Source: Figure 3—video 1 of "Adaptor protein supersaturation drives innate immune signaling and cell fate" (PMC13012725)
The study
The authors ask how death fold domains, protein interaction modules in cell death and immune signalling, pass on and amplify signals. In human HEK293T cells they rebuild a two-protein death pathway whose upstream part is controlled by blue light.

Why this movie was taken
It films the version with the natural apoptosome domains; a companion movie films a version with swapped domains. Top (magenta): opto-APAF1, the APAF1 CARD domain fused to the far-red fluorescent protein miRFP670nano and the blue-light-responsive protein Cry2. Bottom (orange): the effector CASP9 fused to mScarlet-I, whose expression is induced with doxycycline. Both panels appear to show the same field. Live spinning-disk confocal imaging, with 1 min of blue (488 nm) light followed by recovery without it. The printed clock runs from -1.0 to 21.0 min; time zero is presumably the start of the blue light, but this is not stated. Scale bar 10 µm.

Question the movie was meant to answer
How does the distribution of each of the two proteins in the cells change, if at all, during the blue light and in the time after it?

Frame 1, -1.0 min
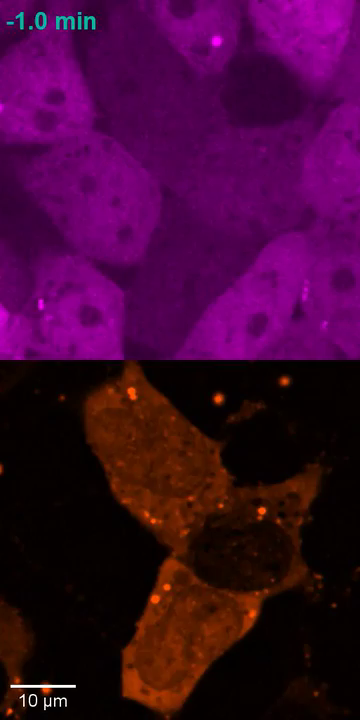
The system is a pared-down apoptosome in living HEK293T cells. In natural apoptosis, cytochrome c released from mitochondria makes APAF1 assemble into a wheel, and its CARDs recruit CASP9 through CARD-CARD contacts, so that crowded CASP9 molecules activate one another. Here Cry2, which oligomerizes in blue light and comes apart over minutes in the dark, replaces that trigger. The experiment asks whether clustered APAF1 CARDs gather CASP9, and whether any CASP9 assembly outlasts the stimulus or dissolves with it.

Before light, both proteins are mostly dispersed. Opto-APAF1 fills cytoplasm and nucleoplasm evenly, sparing round nuclear bodies that are probably nucleoli. Its level varies between cells, and the three central cells expressing most of the visible CASP9 contain relatively little of it. CASP9 is diffuse in their cytoplasm and somewhat weaker in two nuclei; in the third cell, a large oval, probably the nucleus, nearly excludes CASP9 yet contains opto-APAF1.

CASP9-mScarlet already shows bright puncta, mostly without opto-APAF1 counterparts. They are probably lysosomes holding acid-resistant mScarlet, or small aggregates, and cannot count as light responses. The CASP9-expressing cells remain spread and show no blebbing, so there is no visible sign of death yet.

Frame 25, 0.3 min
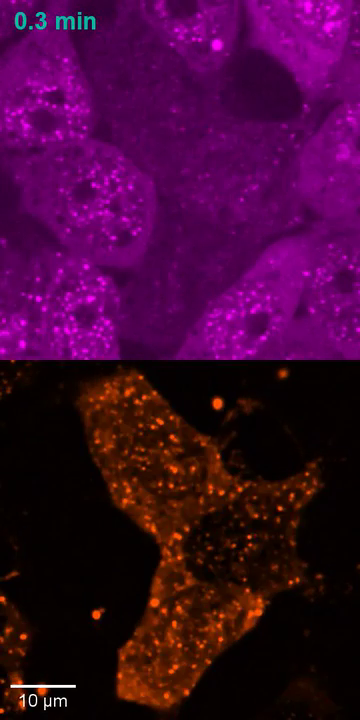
Blue light is now driving opto-APAF1 into clusters, and CASP9 is gathering with almost no lag. Both proteins show few new puncta at 0.0 min, faint ones by 0.1 min and many bright ones by 0.3 min. This supports time zero as light onset and fits Cry2 oligomerizing within seconds.

Neighbours with no visible CASP9 form opto-APAF1 clusters too, so clustering does not need detectable CASP9. Their clusters crowd around the nucleoli, apparently within nuclei, while much of the cytoplasm stays diffuse.

In the three central cells, sparse opto-APAF1 yields only faint puncta, yet CASP9 forms many, in cytoplasm and nuclei alike, as its diffuse signal falls. Even the CASP9-poor nucleus gains them. CASP9 carries no light sensor, so clustered APAF1 CARDs probably recruit it; abundant CASP9 adding to itself through CARD contacts could contribute, but this is untested here. The cells stay spread without clear blebbing, so assembly precedes any visible death.

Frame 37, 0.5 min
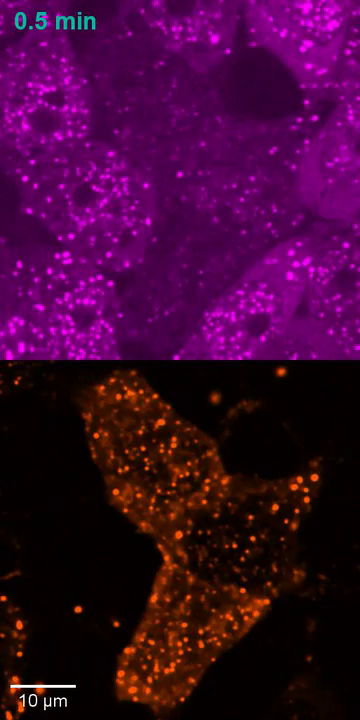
Blue light is still on, and opto-APAF1 clustering is spreading from nuclei into cytoplasm. In the neighbours at the left, clusters that had been mostly around the nucleoli now extend to the cell edge, while part of the lower-right neighbour's cytoplasm stays smooth. The cytoplasmic delay may reflect local differences in concentration or crowding, which this movie cannot separate.

In the central cells, CASP9 puncta become rounder and some larger as the diffuse pool falls further, in nuclei as well as cytoplasm. Assemblies are probably growing by capturing soluble CASP9, perhaps with some fusing; a small focus change may also alter which puncta are seen.

Several of the brightest CASP9 puncta now match opto-APAF1 puncta in position, strengthening the case for CARD-based recruitment. Such crowding should favour CASP9 dimerization and activation, but activity is not reported here, and the cells remain spread without clear blebbing.

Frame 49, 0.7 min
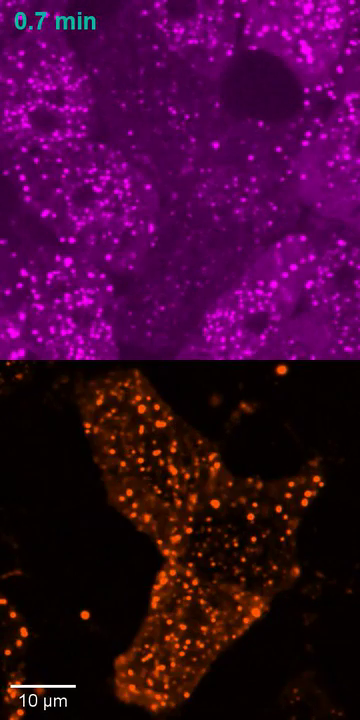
Under continuing blue light, the system is moving from making new clusters to enlarging existing ones. In the central cells, CASP9 is leaving the dispersed pool for rounder, more distinct assemblies, and some are now clearly larger. Capture of soluble CASP9 probably drives this, along with collisions and fusion in the crowded cytoplasm, though puncta shift too much between time points to follow individual mergers, and a slight focus change may contribute.

Opto-APAF1 clustering has also reached the right-hand neighbour, whose cytoplasm was nearly smooth and now holds scattered puncta. That fits a delay in cytoplasmic clustering rather than an inability to cluster.

Around the CASP9-poor nucleus, the brightest CASP9 puncta again coincide with opto-APAF1 puncta, supporting co-assembly. Elsewhere, a large CASP9 assembly at the lower central cell's margin has no equally bright opto-APAF1 partner. It may contain many CASP9 molecules per APAF1, or may not be light-induced. The cells remain spread without clear blebbing.

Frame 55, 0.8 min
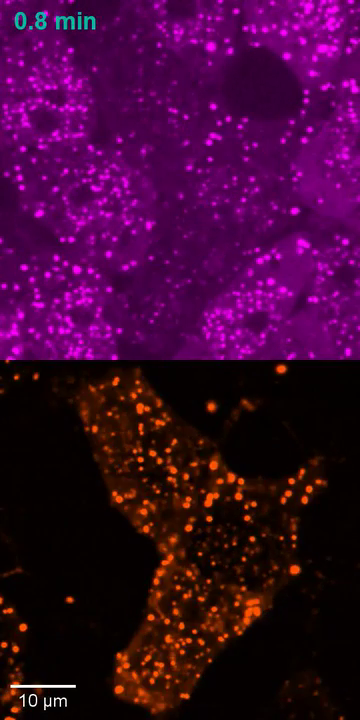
Under continuing blue light, both proteins are becoming concentrated in the same cytoplasmic assemblies. Around the CASP9-poor nucleus, opto-APAF1 puncta are brighter and more numerous than before, and most have a round CASP9 partner in the same place, including the bright one at that cell's outer margin. This strengthens the case for CARD-based recruitment where opto-APAF1 is scarce. The diffuse CASP9 around them, especially in the upper cell, dims a little further, consistent with ongoing capture, though a small focus change could contribute.

Inside that nucleus, CASP9 puncta stay smaller than those in the surrounding cytoplasm. Little CASP9 was there to begin with, so limited supply probably restricts growth; chromatin may also hinder merging.

The large assembly at the lower central cell's margin now appears as several touching puncta, so it may be a cluster of unfused bodies, although motion could also produce this look. The cells remain spread without clear blebbing.

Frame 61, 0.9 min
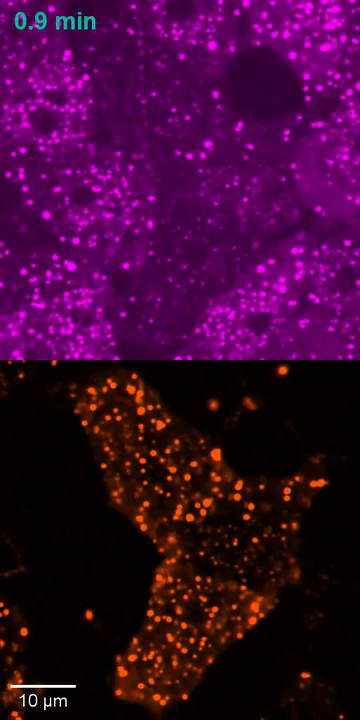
With blue light still on or only about to end, the existing co-assemblies are moving and rearranging, and no new phase is starting. Around the CASP9-poor nucleus and in the upper cell, the brightest CASP9 bodies have shifted, and opto-APAF1 puncta occupy the same new positions. Matching through a rearrangement suggests that both proteins belong to the same mobile bodies, as CARD-based recruitment predicts.

The bright body at that cell's outer margin has faded to a blur in CASP9 and is gone from opto-APAF1. It probably left the focal plane, since its neighbours persist.

The touching bodies at the lower central cell's margin now appear as a few separate round ones, so partial fusion, separation or focal shift are all possible. CASP9 puncta in the CASP9-poor nucleus remain small.

In the lower-right neighbour, opto-APAF1 puncta now occupy much of the formerly smooth cytoplasm, consistent with delayed clustering, though a focus shift may contribute. No clear blebbing is visible.

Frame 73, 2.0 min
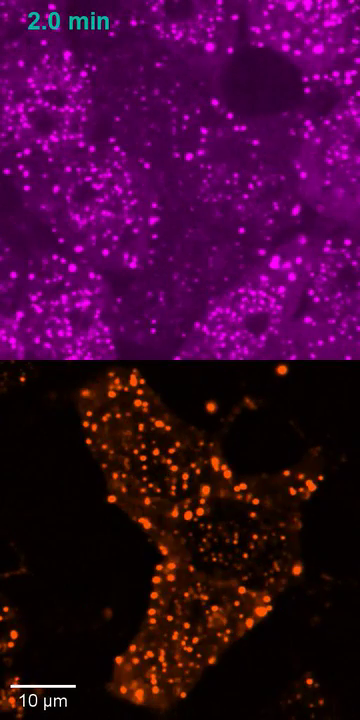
The system is at, or just past, the end of the 1 min blue pulse, and both proteins remain fully clustered. The clock reads 2.0 min, but individual bodies lie almost where they were at 1.0 min, having moved no more than between images seconds apart during the pulse. Little time may really separate the two images, so this is not yet evidence that either assembly lasts in the dark. Cry2 reverts over minutes, so the opto-APAF1 scaffold should in any case still be largely intact, and its puncta do persist in the neighbours.

In the central cells, CASP9 bodies at the cell edges and around the CASP9-poor nucleus are round and large, and about as numerous as at 1.0 min. The touching bodies at the lower cell's margin became one elongated mass by 1.0 min and are now a rounder body with smaller neighbours, which suggests partial, liquid-like coalescence, although a focal shift late in the pulse may contribute. Puncta in the CASP9-poor nucleus stay small.

The body at that cell's outer margin is back in both proteins, confirming that it had only left focus. No blebbing or rounding is visible.

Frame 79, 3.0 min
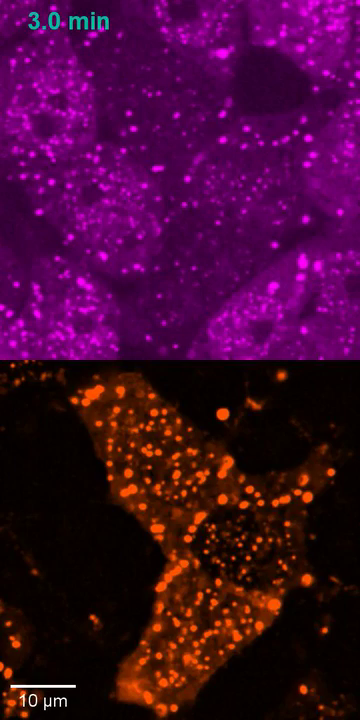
The two proteins are starting to part ways in recovery: opto-APAF1 clusters are loosening while CASP9 bodies persist. In neighbours without visible CASP9, the share of opto-APAF1 held in puncta has fallen by roughly a third to a half, with hazier signal in and around the nuclei, as expected if Cry2 oligomers are reverting in the dark. In the central cells, CASP9 bodies stay bright, round and about as numerous as before, roughly 160 in this plane. CARD contacts may be slowing their release, but opto-APAF1 puncta still match the arc of bodies around the CASP9-poor nucleus and the one at its outer margin, so independence from the scaffold is not shown.

The whole CASP9 image, empty background included, brightened abruptly since 2.0 min, so the detection or display probably changed. The brighter diffuse CASP9 and the seemingly larger bodies therefore cannot be read as release or growth.

The touching bodies at the lower cell's margin are now mostly one large round body, which would fit fusion, although the field and probably the focus also shifted. Beside it, several bodies form a touching row at the cell junction. The central cells remain spread, without clear blebbing.

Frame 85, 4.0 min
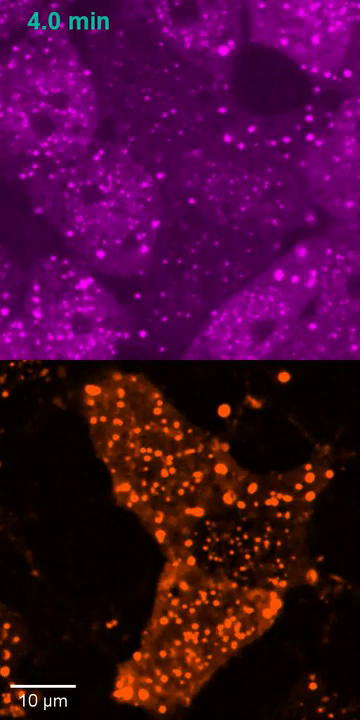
The two proteins' responses diverge further about three minutes into probable darkness: opto-APAF1 is dispersing from many of its clusters, while CASP9 stays largely assembled. In the neighbours, opto-APAF1 puncta thin out and the diffuse nuclear signal looks smoother, consistent with Cry2 reversion. Small puncta in the CASP9-poor nucleus also dim in opto-APAF1, yet many CASP9 puncta remain there. This is the better hint that CASP9 assemblies can outlast much of their scaffold, probably through CARD contacts. The evidence is incomplete, because the bright bodies arching around that nucleus still contain both proteins.

The large round body at the lower cell's margin has given way to a lobed mass with little matching opto-APAF1, and irregular clumps appear elsewhere in that cell. Bodies may be docking without relaxing into spheres, which weakens my earlier case for full, liquid-like fusion. The touching row at the junction has gone, leaving diffuse CASP9; dissolution, movement or focal shift could explain that. The cells remain spread, without clear blebbing.

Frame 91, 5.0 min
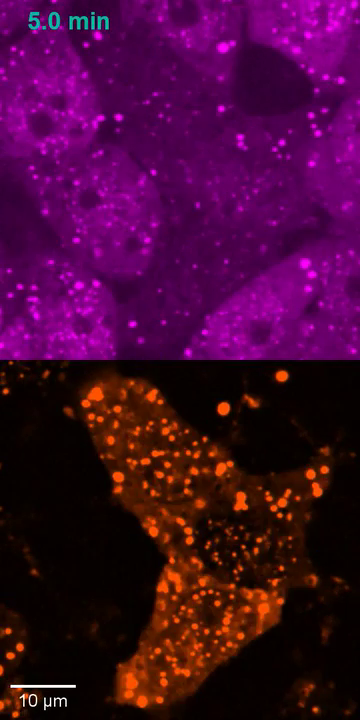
The recovery trend continues: opto-APAF1 keeps leaving its clusters, while most CASP9 stays assembled but begins to thin. In neighbours without visible CASP9, the nuclei look smoother and many small opto-APAF1 puncta have faded, as expected if Cry2 is still reverting. CASP9 bodies in the central cells are about a tenth fewer than at 3.0 min. In the CASP9-poor nucleus, opto-APAF1 puncta are now barely distinct by eye, yet many small CASP9 puncta remain. Averaged over those CASP9 puncta, opto-APAF1 is still enriched, at a little under half its level at the end of the pulse. CASP9 therefore lags behind a thinning scaffold, and residual APAF1 as well as CARD contacts could be holding it.

The large bodies outside that nucleus retain both proteins. Several now touch in a lobed group, matched by a compact opto-APAF1 group, so docking without rounding up still fits better than rapid liquid-like fusion. In the lower cell, the margin mass looks smaller and clumps appear near the cell junction, but focus and movement prevent tracing material between them. The central cells remain spread, without clear blebbing.

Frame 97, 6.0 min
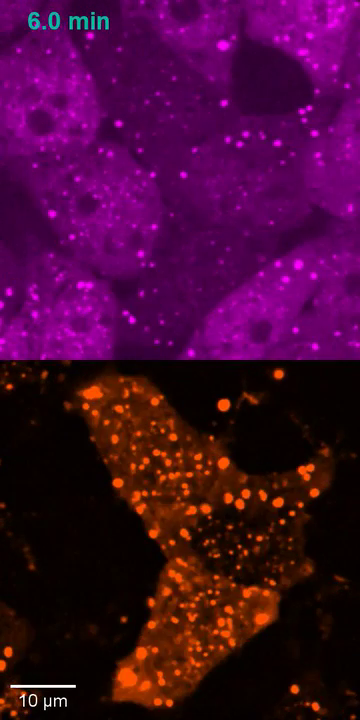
Opto-APAF1 keeps dispersing, and CASP9 has begun to follow it. In neighbours without visible CASP9, the nuclei are smoother still, leaving fewer small opto-APAF1 puncta and some bright ones, consistent with continuing Cry2 reversion. In the central cells, about three quarters of the CASP9 bodies present at 3.0 min remain, and in the upper cell the signal between them is somewhat higher although CASP9 overall is no brighter, as expected if molecules are being released. In the CASP9-poor nucleus, opto-APAF1 is mostly diffuse with a few faint puncta, and at the many small CASP9 puncta it averages only about a quarter of its level at the end of the pulse. CASP9 thus lags its scaffold by minutes, probably helped by CARD contacts, but neither fully keeps its assembly nor has lost all its APAF1.

Above that nucleus, the lobed group has been replaced by separate round bodies, each of the brightest still matched by opto-APAF1. If these are the same bodies, docking was reversible; rounding up or a different focal plane is also possible.

At the lower cell's far tip, CASP9 now forms a large irregular mass with only small opto-APAF1 puncta in the same place. Local clustering or fusion may have built it. The central cells remain spread, without clear blebbing.

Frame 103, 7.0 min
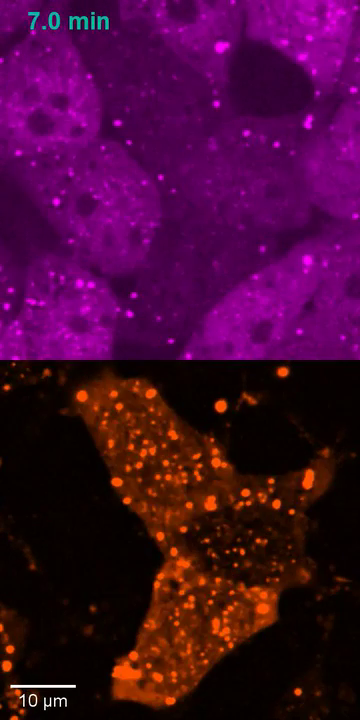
Opto-APAF1 continues to disperse, and CASP9 is now being released steadily behind it. In neighbours without visible CASP9, fewer opto-APAF1 puncta interrupt the nuclear signal, consistent with ongoing Cry2 reversion. In the central cells, the share of CASP9 held in bright bodies has fallen by roughly 40% since 3.0 min, while the diffuse signal of the upper cell has risen. The fall has been gradual through several focal shifts, so slow release explains it better than focus alone. The CASP9-poor nucleus has almost no distinct opto-APAF1 puncta but still holds many small CASP9 puncta, at which a weak opto-APAF1 enrichment persists. CARD contacts probably delay their disassembly, with some scaffold still present.

At that cell's outer margin, three touching bodies have become one elongated mass matched by opto-APAF1, which suggests docking or partial fusion without rapid rounding. In the lower cell, the round corner body now has a small opto-APAF1 partner, so such large bodies are not always free of scaffold.

Many CASP9 bodies in the lower cell look smaller against a brighter diffuse background, in line with release. The central cells remain spread, without clear blebbing.

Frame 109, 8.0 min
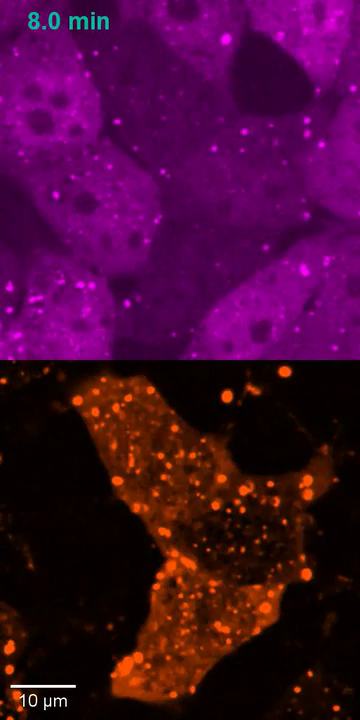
Opto-APAF1 keeps dispersing, and CASP9 assembly is clearly declining behind it. In neighbours without visible CASP9, the nuclei are smoother with fewer small opto-APAF1 puncta, as continued Cry2 reversion predicts. The CASP9-poor nucleus has essentially no distinct opto-APAF1 puncta, and its stronger CASP9 puncta have fallen from about 40 at 3.0 min to about 24. Across the central cells, the share of CASP9 in bright bodies is down by nearly half since then, and diffuse CASP9 has risen in the upper cell and around the CASP9-poor nucleus. CARD contacts may therefore slow disassembly rather than prevent it; the focal plane moved again, but the decline has continued from minute to minute.

The larger bodies persist with their scaffold. At the outer margin, the elongated mass is now two separate round bodies, each matched by opto-APAF1, so the earlier mass was probably docked bodies rather than partly fused ones. A bright body newly in view farther along that margin also contains both proteins, as does the mass at the lower cell's tip. An elongated CASP9 body at the cell junction has no clear opto-APAF1 partner. The central cells remain spread, without clear blebbing.

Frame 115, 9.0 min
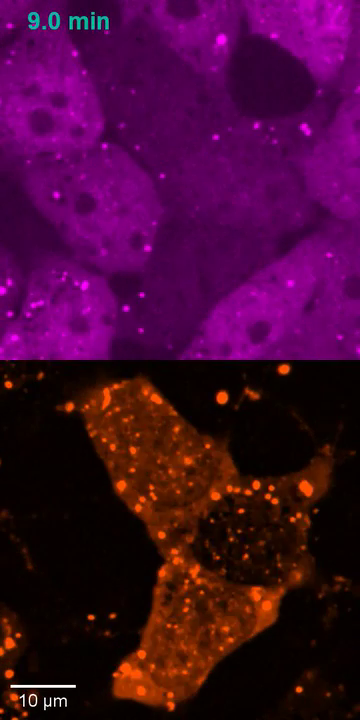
Opto-APAF1 is still dispersing as Cry2 presumably reverts, and CASP9 continues to come apart behind it. In the neighbours, nuclei lose more small opto-APAF1 puncta, and many cytoplasmic ones have faded in the lower-right neighbour. The CASP9-poor nucleus, now sharply outlined in a shifted focal plane, has smooth opto-APAF1 but still contains CASP9 puncta, about 19 strong ones compared with about 40 at 3.0 min. The thinning seen at 8.0 min has therefore continued in a plane where the nucleus is crisp, so it is probably real loss. Across the central cells, less than half of the CASP9 once held in bright bodies remains there, which favours CARD contacts slowing disassembly rather than maintaining assembly.

Outside that nucleus, the larger co-assemblies keep their scaffold. The two bodies at the outer margin have become one lobed body in both proteins, so docking appears to recur. The mass at the lower cell's tip now appears as several bodies, at least three matched by opto-APAF1, which suggests clustered rather than fully fused assemblies. In contrast, an elongated CASP9 body at the upper cell's end has no clear partner. The central cells remain spread, without clear blebbing.

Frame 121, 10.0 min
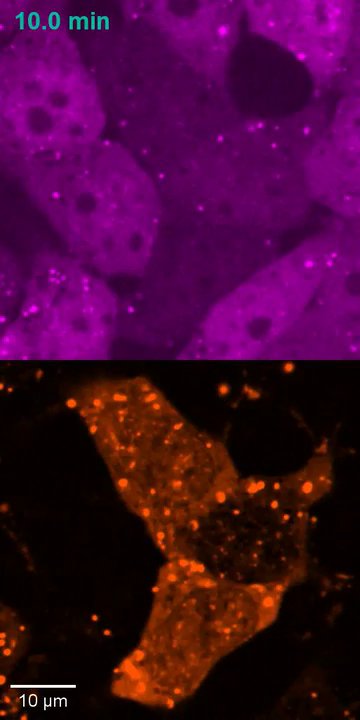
CASP9's small assemblies are being lost throughout the central cells, several minutes behind opto-APAF1. In neighbours without visible CASP9, the nuclei are smoother again, consistent with continued Cry2 reversion, although some clusters remain in the lower-left neighbour and along the edge of the lower-right one. Since 3.0 min, strong CASP9 puncta in the interiors of the upper and lower cells have fallen by about three quarters or more, and those in the CASP9-poor nucleus by more than half, against a more even and brighter diffuse signal. The nuclear edge has blurred as the focal plane moved, but the decline has been steady over seven minutes in planes both sharp and soft, so slow release after scaffold loss is the best explanation. The puncta left in the CASP9-poor nucleus have no clear opto-APAF1 counterparts by eye.

The larger bodies continue to rearrange with their scaffold. Above that nucleus, several touch in a lobed group matched by a tight opto-APAF1 group, while the lobed body at the outer margin is now smaller and rounder in both proteins; fusion, separation or focus could explain it. A junction body also has a small opto-APAF1 partner. The central cells remain spread, without clear blebbing.

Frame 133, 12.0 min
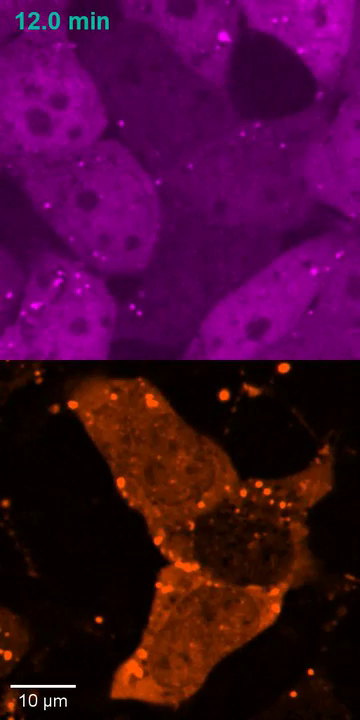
CASP9's gradual release is now nearly complete for small assemblies, while larger bodies persist. From 11.0 to 12.0 min the last scattered puncta fade from the interiors of the upper and lower cells, which are largely nuclei, and only a few faint ones remain in the CASP9-poor nucleus. That nucleus is again clearly outlined, as at 9.0 min when it held more puncta. About 45 CASP9 bodies remain in the central cells, compared with roughly 160 at 3.0 min, and the upper cell's diffuse signal has risen by about a quarter while total CASP9 stayed level. This is what redistribution from assemblies to the soluble pool predicts: CARD contacts probably slow disassembly after Cry2 reversion but do not prevent it.

The surviving bodies lie in cytoplasm, mainly along cell edges and around the CASP9-poor nucleus, where a row of rounded bodies is matched by small opto-APAF1 puncta. Residual scaffold may help stabilise them, or their size may; some could also be puncta of the kind present before light. The touching bodies at the junction lack clear partners. The large outer-margin body is missing from both proteins, through dissolution, movement or focal change. The central cells remain spread, without clear blebbing.

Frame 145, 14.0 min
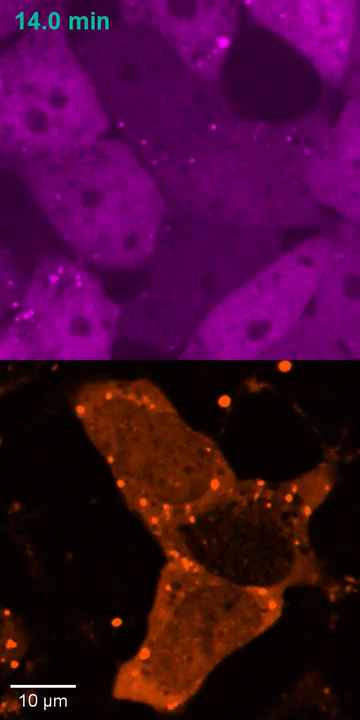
CASP9 has now mostly returned to the dispersed state, leaving bodies chiefly at cell edges and around the CASP9-poor nucleus. The interiors of the upper and lower cells stay smooth, their nuclei again slightly weaker in CASP9 than the cytoplasm, and the CASP9-poor nucleus keeps only a few very faint puncta. Small puncta have stayed sparse at 13.0 and 14.0 min as the focal plane moved, which strengthens the case for release once Cry2 reverts.

The number of bodies has levelled off since 12.0 min. Along the edges of the upper and lower cells it is now close to the number present before light, so many may be pre-existing aggregates or lysosomal signal rather than surviving light-driven assemblies. Above the CASP9-poor nucleus there are still more than before light, and most of the bright ones there and along the upper cell's edge match small opto-APAF1 puncta, so residual scaffold may hold those. Bodies at the lower cell's margin and the junction lack clear partners.

The mass at the lower cell's tip has given way to one round body, and a touching row above the nucleus at 13.0 min is now separate bodies, through shrinkage, movement or focus. Neighbours' opto-APAF1 is nearly smooth, except for clusters in the lower-left cell. There is no clear blebbing.

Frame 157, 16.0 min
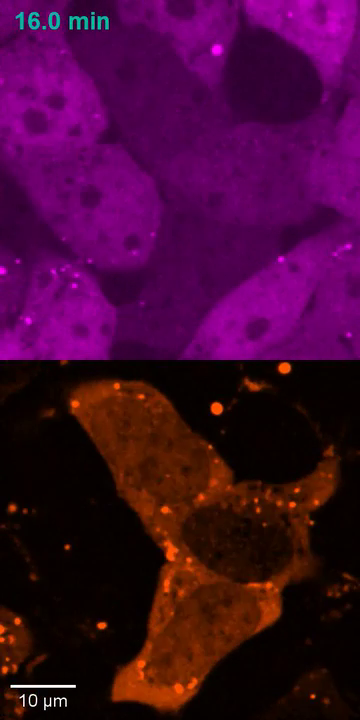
Opto-APAF1 puncta in the central cells have nearly vanished, while the remaining CASP9 bodies show little net loss. At 15.0 min, small opto-APAF1 puncta still matched CASP9 bodies along the upper cell's edge and above the CASP9-poor nucleus; now only a few faint ones can be made out. The upper cell's edge shows somewhat fewer CASP9 bodies, but those above the nucleus are about as numerous as at 14.0 and 15.0 min. The loss of visible scaffold is therefore not matched by a clear wave of CASP9 dissolution. The focal plane also moved, bringing clusters into view in the lower-right neighbour, so bodies of either kind may simply have left focus.

CASP9 bodies at the junction, near the lower cell's tip and above the nucleus persist without clear opto-APAF1 partners. They may be slow-dissolving remnants held by CARD contacts, or the kind of scaffold-free puncta present before light. The CASP9-poor nucleus stays nearly smooth, supporting lasting release there. The central cells remain spread, without clear blebbing.

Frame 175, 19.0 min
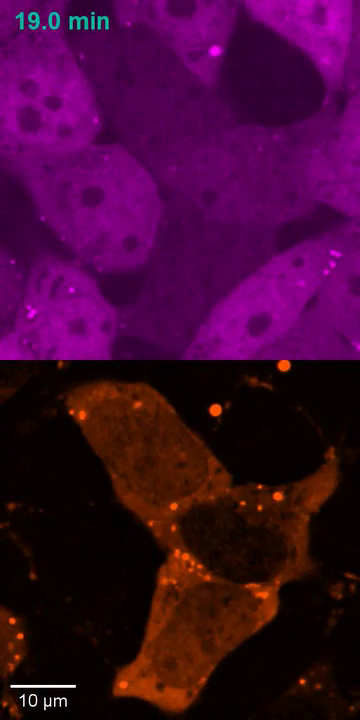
CASP9 is settling close to its dispersed, pre-light state, with a modest set of bodies left mostly at cell contacts and around the CASP9-poor nucleus. Cell interiors stay smooth, and that nucleus shows no distinct puncta in either protein, so release there looks lasting. Between 17.0 and 18.0 min the lower cell's tip loses most of its CASP9 bodies, leaving one by 19.0 min, although the focal plane also shifted. Overall, the number of bodies has changed only slowly since 12.0 min, so what remains is either dissolving very slowly or was never part of the light response.

At the junction, the irregular CASP9 mass separates into several small bodies that keep rearranging, with no clear opto-APAF1 partners. This suggests docked assemblies rather than one fused body; some may be pre-light aggregates.

Above the CASP9-poor nucleus, one round CASP9 body is bright again from 17.0 min, with at most faint opto-APAF1 specks nearby, so it has either moved back into focus or persists with little scaffold. Opto-APAF1 clusters remain in the lower-left neighbour, but it had a similar number before light, so they need not be unreversed light clusters. A short row along the lower-right neighbour's edge is harder to assign. The central cells remain spread, without clear blebbing.

